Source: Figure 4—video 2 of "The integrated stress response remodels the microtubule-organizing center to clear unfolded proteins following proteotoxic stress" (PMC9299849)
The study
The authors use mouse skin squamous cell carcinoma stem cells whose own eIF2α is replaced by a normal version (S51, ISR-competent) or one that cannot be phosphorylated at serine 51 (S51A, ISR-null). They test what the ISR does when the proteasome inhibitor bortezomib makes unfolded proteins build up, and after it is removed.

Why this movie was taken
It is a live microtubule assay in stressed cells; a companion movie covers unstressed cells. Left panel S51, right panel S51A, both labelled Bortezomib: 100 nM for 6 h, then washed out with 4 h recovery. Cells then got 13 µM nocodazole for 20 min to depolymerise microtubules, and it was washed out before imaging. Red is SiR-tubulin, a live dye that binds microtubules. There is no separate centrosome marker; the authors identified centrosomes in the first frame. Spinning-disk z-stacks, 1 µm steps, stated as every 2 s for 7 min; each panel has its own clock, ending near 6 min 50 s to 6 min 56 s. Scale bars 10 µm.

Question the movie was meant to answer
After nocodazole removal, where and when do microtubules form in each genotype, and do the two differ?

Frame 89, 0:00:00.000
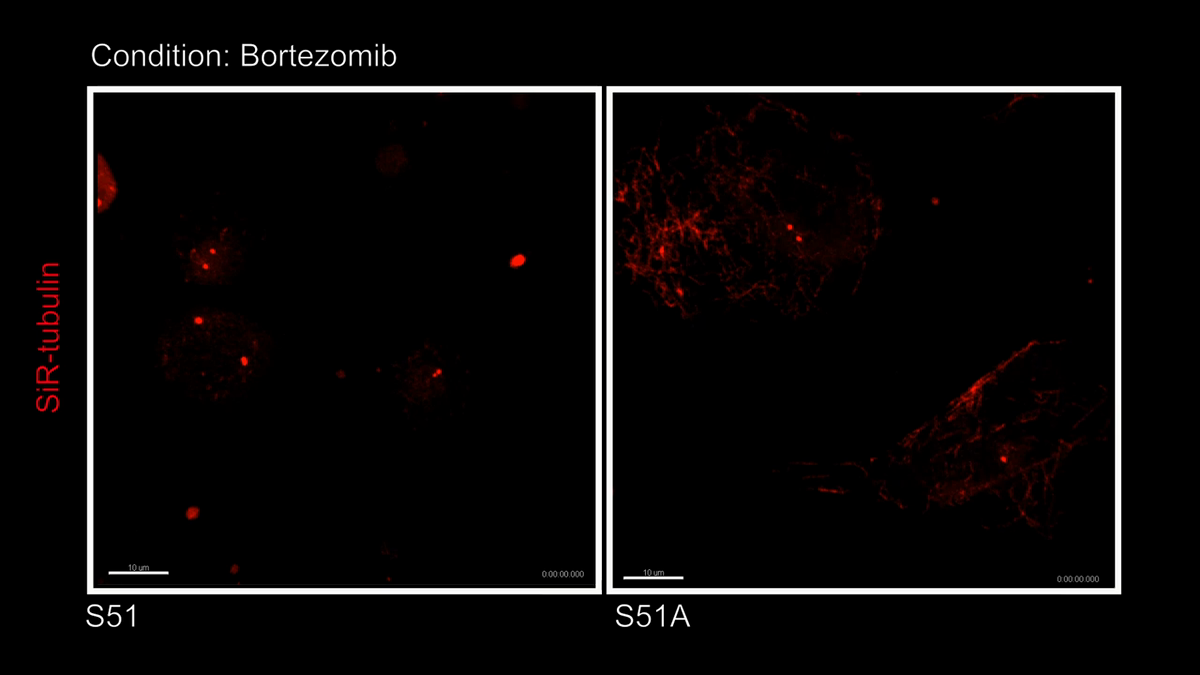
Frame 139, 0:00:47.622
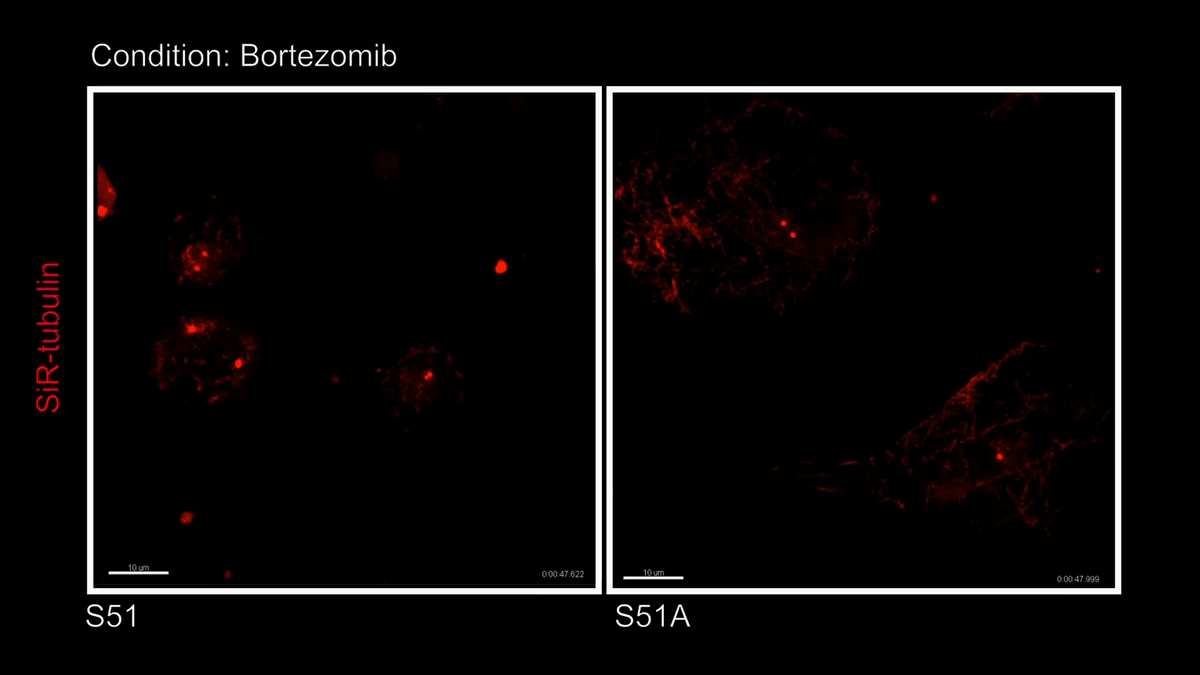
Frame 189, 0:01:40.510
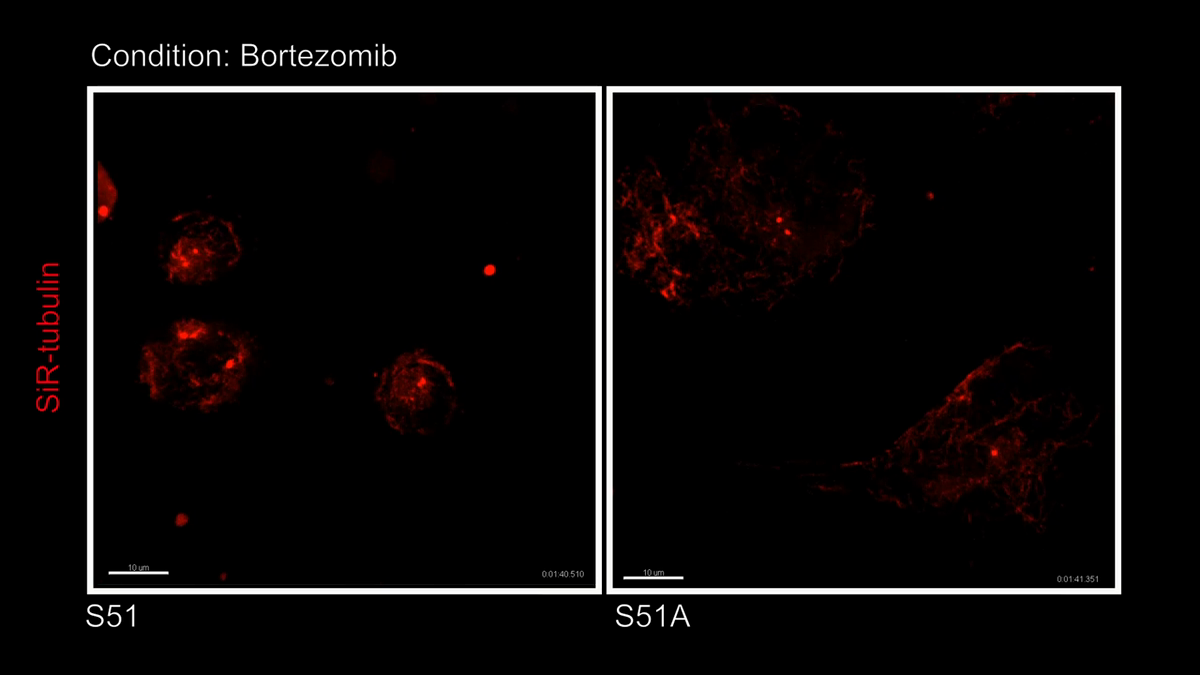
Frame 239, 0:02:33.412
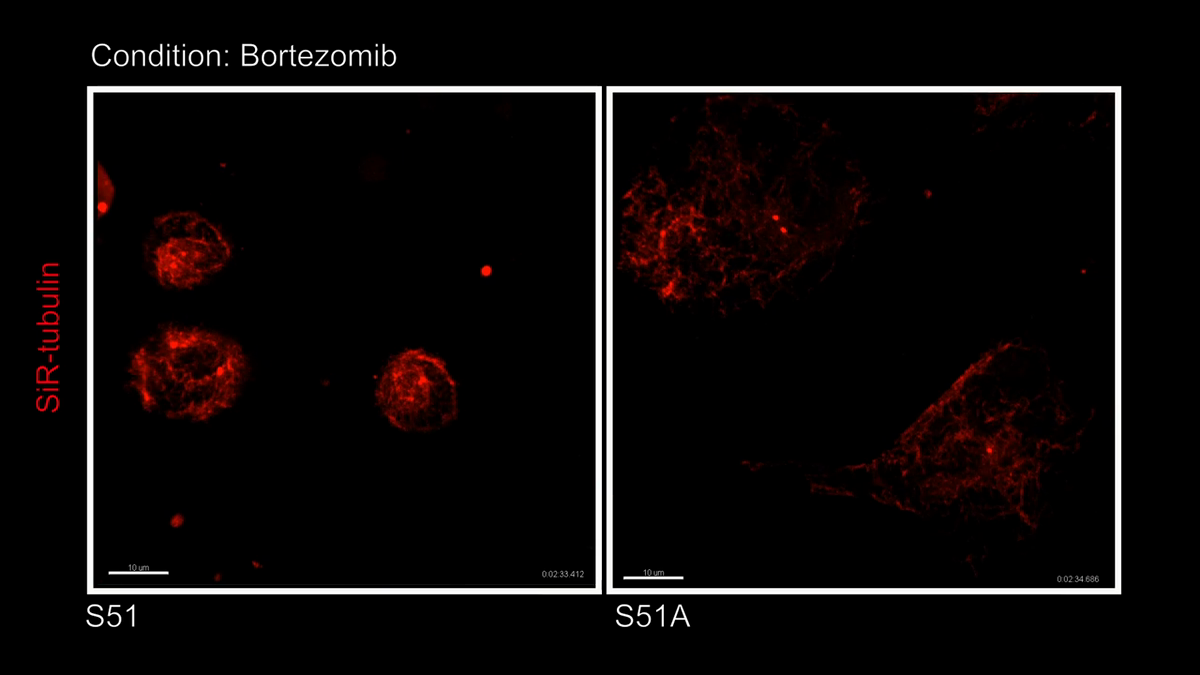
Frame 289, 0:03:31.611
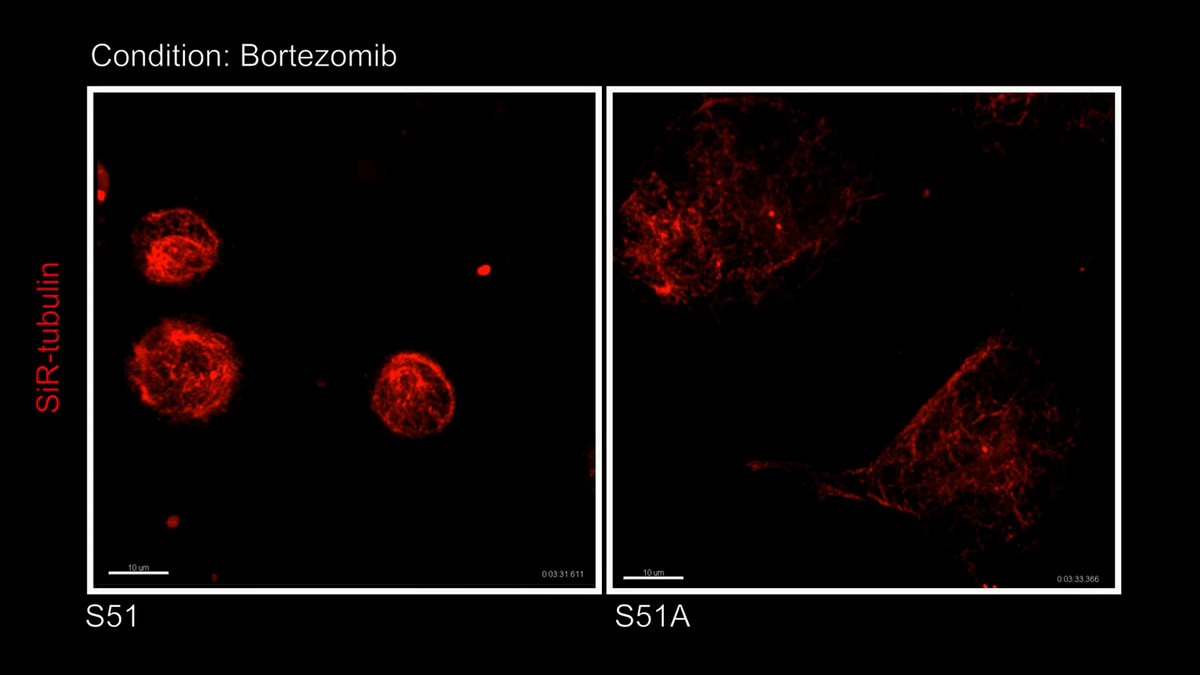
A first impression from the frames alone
ISR-null cells hold curly, non-radial microtubules at the first time point, and these dim slightly before any net growth. The frames show many curved filaments in both S51A cells at clock 0, not centred on the bright foci. Over about the first 48 s their layout is largely kept and the signal falls slightly; only then does net assembly begin. Filaments from a fast pre-imaging regrowth would be expected to keep growing. The early stasis therefore leans toward filaments that survived nocodazole. In other cells, curly non-centrosomal microtubules are often long-lived, detyrosinated or acetylated, and drug-resistant. The unstressed companion movie starts nearly bare in both genotypes, so the filaments seem tied to bortezomib recovery without eIF2α phosphorylation. A stabilised subset in ISR-null stressed cells is an inference. Uneven drug washout or taxane-like stabilisation by SiR-tubulin could also produce it.

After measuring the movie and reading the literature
Leftover microtubules in two stressed mutant cells
In both measurable stressed cells that cannot mount the integrated stress response, a curly microtubule network is already present in the first image, and it shrinks in one cell and stalls in the other before regrowing, so some of what was described as new non-centrosomal growth may be network that the drug had not removed.

The deciding test is missing: no image was taken while nocodazole was present, so nobody can see here which filaments survived it. What can be seen is the first image after washout. Both measurable stressed ISR-null cells (2 of 2) hold many curved filaments that are not arranged around the bright foci. The three stressed ISR-competent cells do not. The contrast with unstressed cells is smaller than the first reader thought: with gain, vehicle cells of both genotypes show short curly pieces. By filament density only the upper ISR-null cell exceeds all vehicle cells; the lower one falls inside the vehicle ISR-null range and differs in how long its connected filaments are.

The early dip is firm in one of two cells. The upper cell's signal falls to 0.83 by 48 s, and it loses 20% of its filament length even after the first step is ignored. The lower cell falls 7% and then holds, hardly more than the 5% in two vehicle boxes. Debris also dims at the first step, so part of the dip is image sharpness. Both cells take off late, 85-95 s against 26-63 s in vehicle boxes. The foci stay bright, so bleaching is not the cause.

I infer, at about 0.65, that most of these filaments outlived the drug. Calling them stabilised goes too far: they persist no better than filaments in vehicle cells, and the lower cell shows some elongation. A genotype cause is untested. There is one field per genotype, uneven washout is possible, and ISR-competent cells are round at this time while ISR-null cells are flat.

The authors described this movie as "prominent non-centrosomal microtubule growth" and suggested compensation. Figure 4F shows filaments at frame 1 in two more ISR-null cells, without comment; these may come from the same dish. Against a general surviving network, the fixed ISR-null crop in Figure 4E shows none that is obvious. Their depolymerisation control carries no genotype or stress label.

The nearest known result is that losing PERK, an eIF2α kinase, stabilises non-centrosomal microtubules in MCF10A cells. Non-centrosomal regrowth after nocodazole is ordinary in 3T3 cells. What remains new is narrow: in a few ISR-null cells recovering from bortezomib, a network is present before net regrowth begins, so counting every non-centrosomal filament as new growth is unsafe. Fixing both genotypes in nocodazole, with and without SiR-tubulin, would settle it.

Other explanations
1) Incomplete depolymerisation or uneven washout of one dish, no genotype effect: about 0.4 as main cause of the difference. For: one field per genotype, late take-off, remnants in vehicle cells. The Figure 4F field is a different field, but with a 5.3 s interval against 2 s stated, several positions in one run are possible, so it may be the same dish (inference); it does not exclude this rival. 2) Cell shape: S51 round at 4 h, S51A flat; rounding may blur or remove network. Flat vehicle cells lack the long network, so shape alone does not make it. Contributor, about 0.4, overlapping. 3) Fast non-centrosomal regrowth before imaging (near the authors' reading): about 0.25; net loss in 1/2 cells and the lag speak against it, elongation in the lower cell for it. 4) SiR-tubulin (docetaxel-based) plus verapamil protecting filaments: same dye in all panels, so unequal uptake would be needed; untested. 5) Bleaching: foci steady, rejected. Focus or sharpness: the first-step drop is shared by debris and some vehicle boxes, so about half of the upper-cell dip and nearly all of the lower-cell dip may be this. 6) Direct bortezomib action on tubulin: S51 cells had the same drug; not enough alone.

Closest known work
Nearest, opened at passages: PMC12548782 (2025): abrogating PERK stabilises non-centrosomal microtubules; ER stress reduces non-radial microtubules in wild type; CAMSAP2 knockdown rescues PERK loss. Same direction and pathway; differs in cells (MCF10A), stress (tunicamycin), and PERK loss rather than S51A. Left as new: only that a network is present at the start of a washout movie in bortezomib-recovering S51A cells, in 2 movie and 2 still cells. Source PMC9299849 (opened): non-centrosomal growth, not survivors. PMC4074188 (opened): Cep192 loss raises non-centrosomal regrowth 2.6-fold after ice. PMC6698575 (opened): 3T3 cells regrow away from the centrosome after nocodazole. PMC8131610 (opened): bortezomib raises tubulin polymer in neurons; it cites Poruchynsky 2008 on proteasome inhibitors and microtubule stabilisation in cultured cells (title only). PMC5898915: abstract only.

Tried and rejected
Bleaching. Duplicate or spliced frames: repeats come from playback rate. Drift as sole cause of dimming. Special persistence of S51A filaments: not above vehicle. Rising diffuse signal as proof of depolymerisation: also rises in vehicle, withdrawn. Survivors seeding regrowth: not distinctive. 'Vehicle starts nearly bare': wrong at higher gain. Saturation: at most 0.01% of S51A pixels >=250 early. Figure 4F as proof against a single bad dish: withdrawn, dish identity unknown.

